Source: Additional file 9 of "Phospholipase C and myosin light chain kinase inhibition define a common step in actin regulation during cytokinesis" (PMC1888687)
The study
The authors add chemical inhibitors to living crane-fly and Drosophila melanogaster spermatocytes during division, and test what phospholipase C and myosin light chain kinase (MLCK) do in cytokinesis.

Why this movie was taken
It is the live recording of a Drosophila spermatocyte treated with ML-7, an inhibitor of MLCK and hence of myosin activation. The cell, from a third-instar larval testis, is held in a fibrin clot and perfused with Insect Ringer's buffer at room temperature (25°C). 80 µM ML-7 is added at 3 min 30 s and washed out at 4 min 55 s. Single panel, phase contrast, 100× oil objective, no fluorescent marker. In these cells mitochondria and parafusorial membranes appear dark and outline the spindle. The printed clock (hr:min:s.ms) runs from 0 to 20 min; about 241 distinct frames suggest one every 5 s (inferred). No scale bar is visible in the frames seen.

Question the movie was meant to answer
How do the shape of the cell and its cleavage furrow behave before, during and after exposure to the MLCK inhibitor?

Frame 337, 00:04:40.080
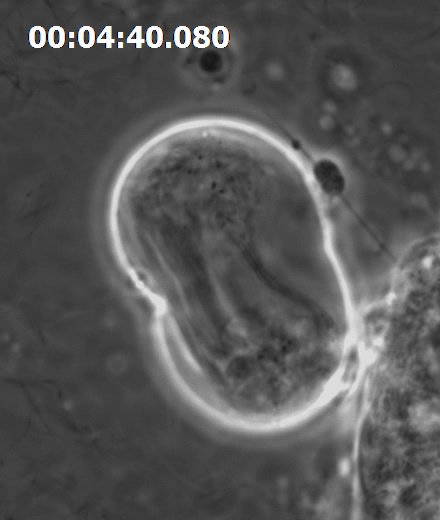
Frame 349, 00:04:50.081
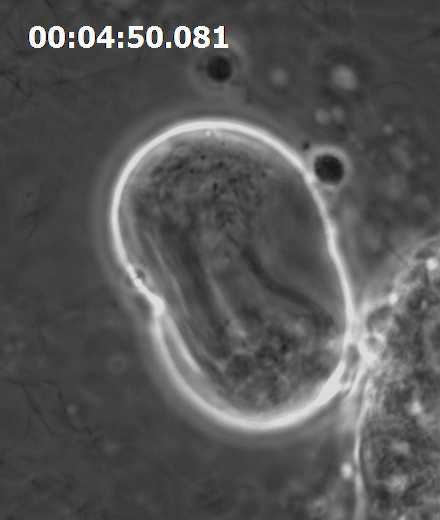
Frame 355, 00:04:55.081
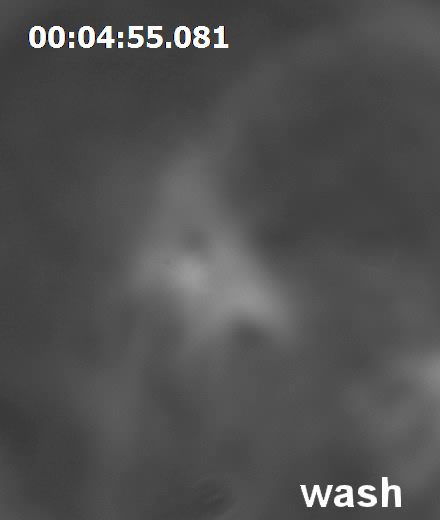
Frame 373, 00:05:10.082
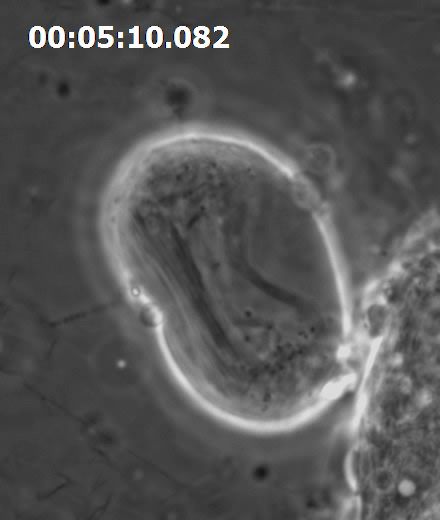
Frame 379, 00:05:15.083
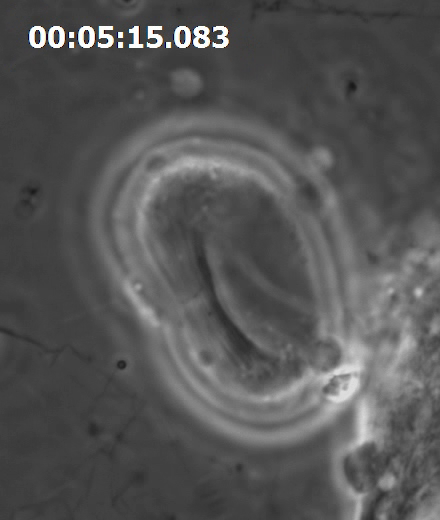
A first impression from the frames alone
The furrow regresses unequally, keeps a kink on one flank, and restarts first at that kink. Seen: under ML-7 the tissue-facing notch flattens and then turns convex, while the opposite notch becomes shallow but stays visible at 5:10, 5:20 and 6:15. That notch deepens first, from about 6:20. The tissue-facing concavity returns roughly 50 s later. Known: spindle signals can place RhoA activity and the ring at the equator. Inference: part of the ring or its membrane anchor may have survived with its myosin inactive, so recovery is reactivation and not new assembly. A lasting spindle cue, locally stiffer cortex or attached clot could also explain it.

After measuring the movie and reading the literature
Cleavage furrow flattens more on one side
In one dividing fly sperm-precursor cell briefly given a myosin-blocking drug, the furrow flattened fully on the side facing tissue but left a small dent on the free side; after washout the dented side did not start moving inward first.

A Drosophila spermatocyte given an 85 s pulse of ML-7 loses its furrow and then makes it again. The first reader saw the two flanks behave differently. Half of that holds, in one cell.

The restart claim fails. Concavity is visible sooner on the free flank, but a convex flank must move in before it can look concave. Followed directly, the cortex starts inward near 368 s at the earliest free site and 368-388 s at tissue sites, at similar speeds. A second edge definition gave equal slopes and a tissue flank that was, if anything, earlier, with a start too close to the fit limit to size. A last control removed cell rotation and whole-cell narrowing: motion was confined to the equator on both flanks, and a 2 px rise in concavity came at 400-405 s on the free flank and 375-395 s on the tissue flank. In the reader's favour, the free notch is always deeper, and with a short chord it deepens faster after about 425 s.

Unequal regression is real. Notch depths fell from 20 and 17 px (free, tissue) at 205 s to 10.3 and 2.7 px at 290 s and 6.5 and 1.1 px at 365 s. The tissue flank became flat or convex; the free flank never did. The kink shows in focused frames.

By eye, 2 of 3 other regression movies are also unequal: Drosophila and crane-fly cells under U73122, against a nearly symmetric ET-18 cell. None recovers, so restart order could not be tested elsewhere. The paper's other ML-7 cell keeps shallow kinks on both flanks.

What is seen is unequal flattening, a persisting kink and no head start. The cause is untested. My best guess is that the pulse ended while an already asymmetric furrow was relaxing; the free notch had been deeper for most of the earlier record, although depths were nearly equal at drug addition. Pull from tissue, an off-centre spindle, or a body lodged in the cleft remain open. A surviving ring piece is less likely, since fixed ML-7 cells show no equatorial phospho-myosin or actin band, though anillin and septin were not stained.

The paper reports reversible regression and plots only diameter. Lopsided furrowing and local microtubule placement of ring parts in these cells are known. This is a modest single case, not evidence for furrow memory.

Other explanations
1. Attached tissue deforms one flank. For: a taut straight edge runs to the contact, which changes at perfusion; concavity returns nearer the contact; in S4 the flank beside a neighbour also goes first. Against: the contact lies off the equator; S3 is unequal without an obvious large tissue contact. About 27%.
2. Off-centre spindle cue. For: mitochondrial bundles lie nearer the free cortex at 300-365 s (kymograph); microtubule contact places ring parts in these cells (PMC4029619). Against: the gap opens mainly because the tissue cortex moved out; the near flank has no earlier onset. About 15%.
3. Surviving ring piece or membrane anchor, reactivated (first reader). For: kink never lost; later faster deepening there. Against: no head start; fixed ML-7 cells lack equatorial phospho-Sqh and F-actin (Fig. 7D; Fig. 6D, crane-fly). Total myosin, anillin and septin were not stained. About 8%.
4. Bead, bleb or clot in the free cleft holds the membrane: a bead and a round body sit there. Not excluded; about 5%.
5. Focus or halo artefact: unlikely for the kink, which persists through many focused frames and two edge definitions.

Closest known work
Nearest opened: PMC1888687 (source): same reversible ML-7 regression; no flank analysis. What is left as new: only that one flank kept a kink and that this flank had no head start, in one cell.
PMC4029619 (passages opened): Drosophila spermatocytes; ring parts gather where peripheral microtubules touch the equator. Same cell type; no drug pulse, regression or restart.
PMC12013513 (passages opened): unilateral furrowing with leading and lagging edges in the C. elegans zygote, anillin dependent. Same kind of asymmetry; different cell, no regression and recovery.
PMC1762308 (abstract only): light chain phosphorylation needed for equatorial myosin in S2 cells.
The crane-fly ML-7 study (ref. 29) was not found in the open search and is unchecked.

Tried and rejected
Hull depth as a restart clock: rejected, it cannot register a convex flank moving in. Sliding-site sagitta: rejected for onset, its site jumps. Fixed-site sagitta fits: noisy, many onsets at the search limit. A check tissue onsets are at the lower limit, so their size is not used. Whole-cell rotation or narrowing as the cause of the tissue-flank motion: tested and rejected. Background registration jumps about 13-17 px in y between pre-drug and later frames, so positions across that step are not relied on.

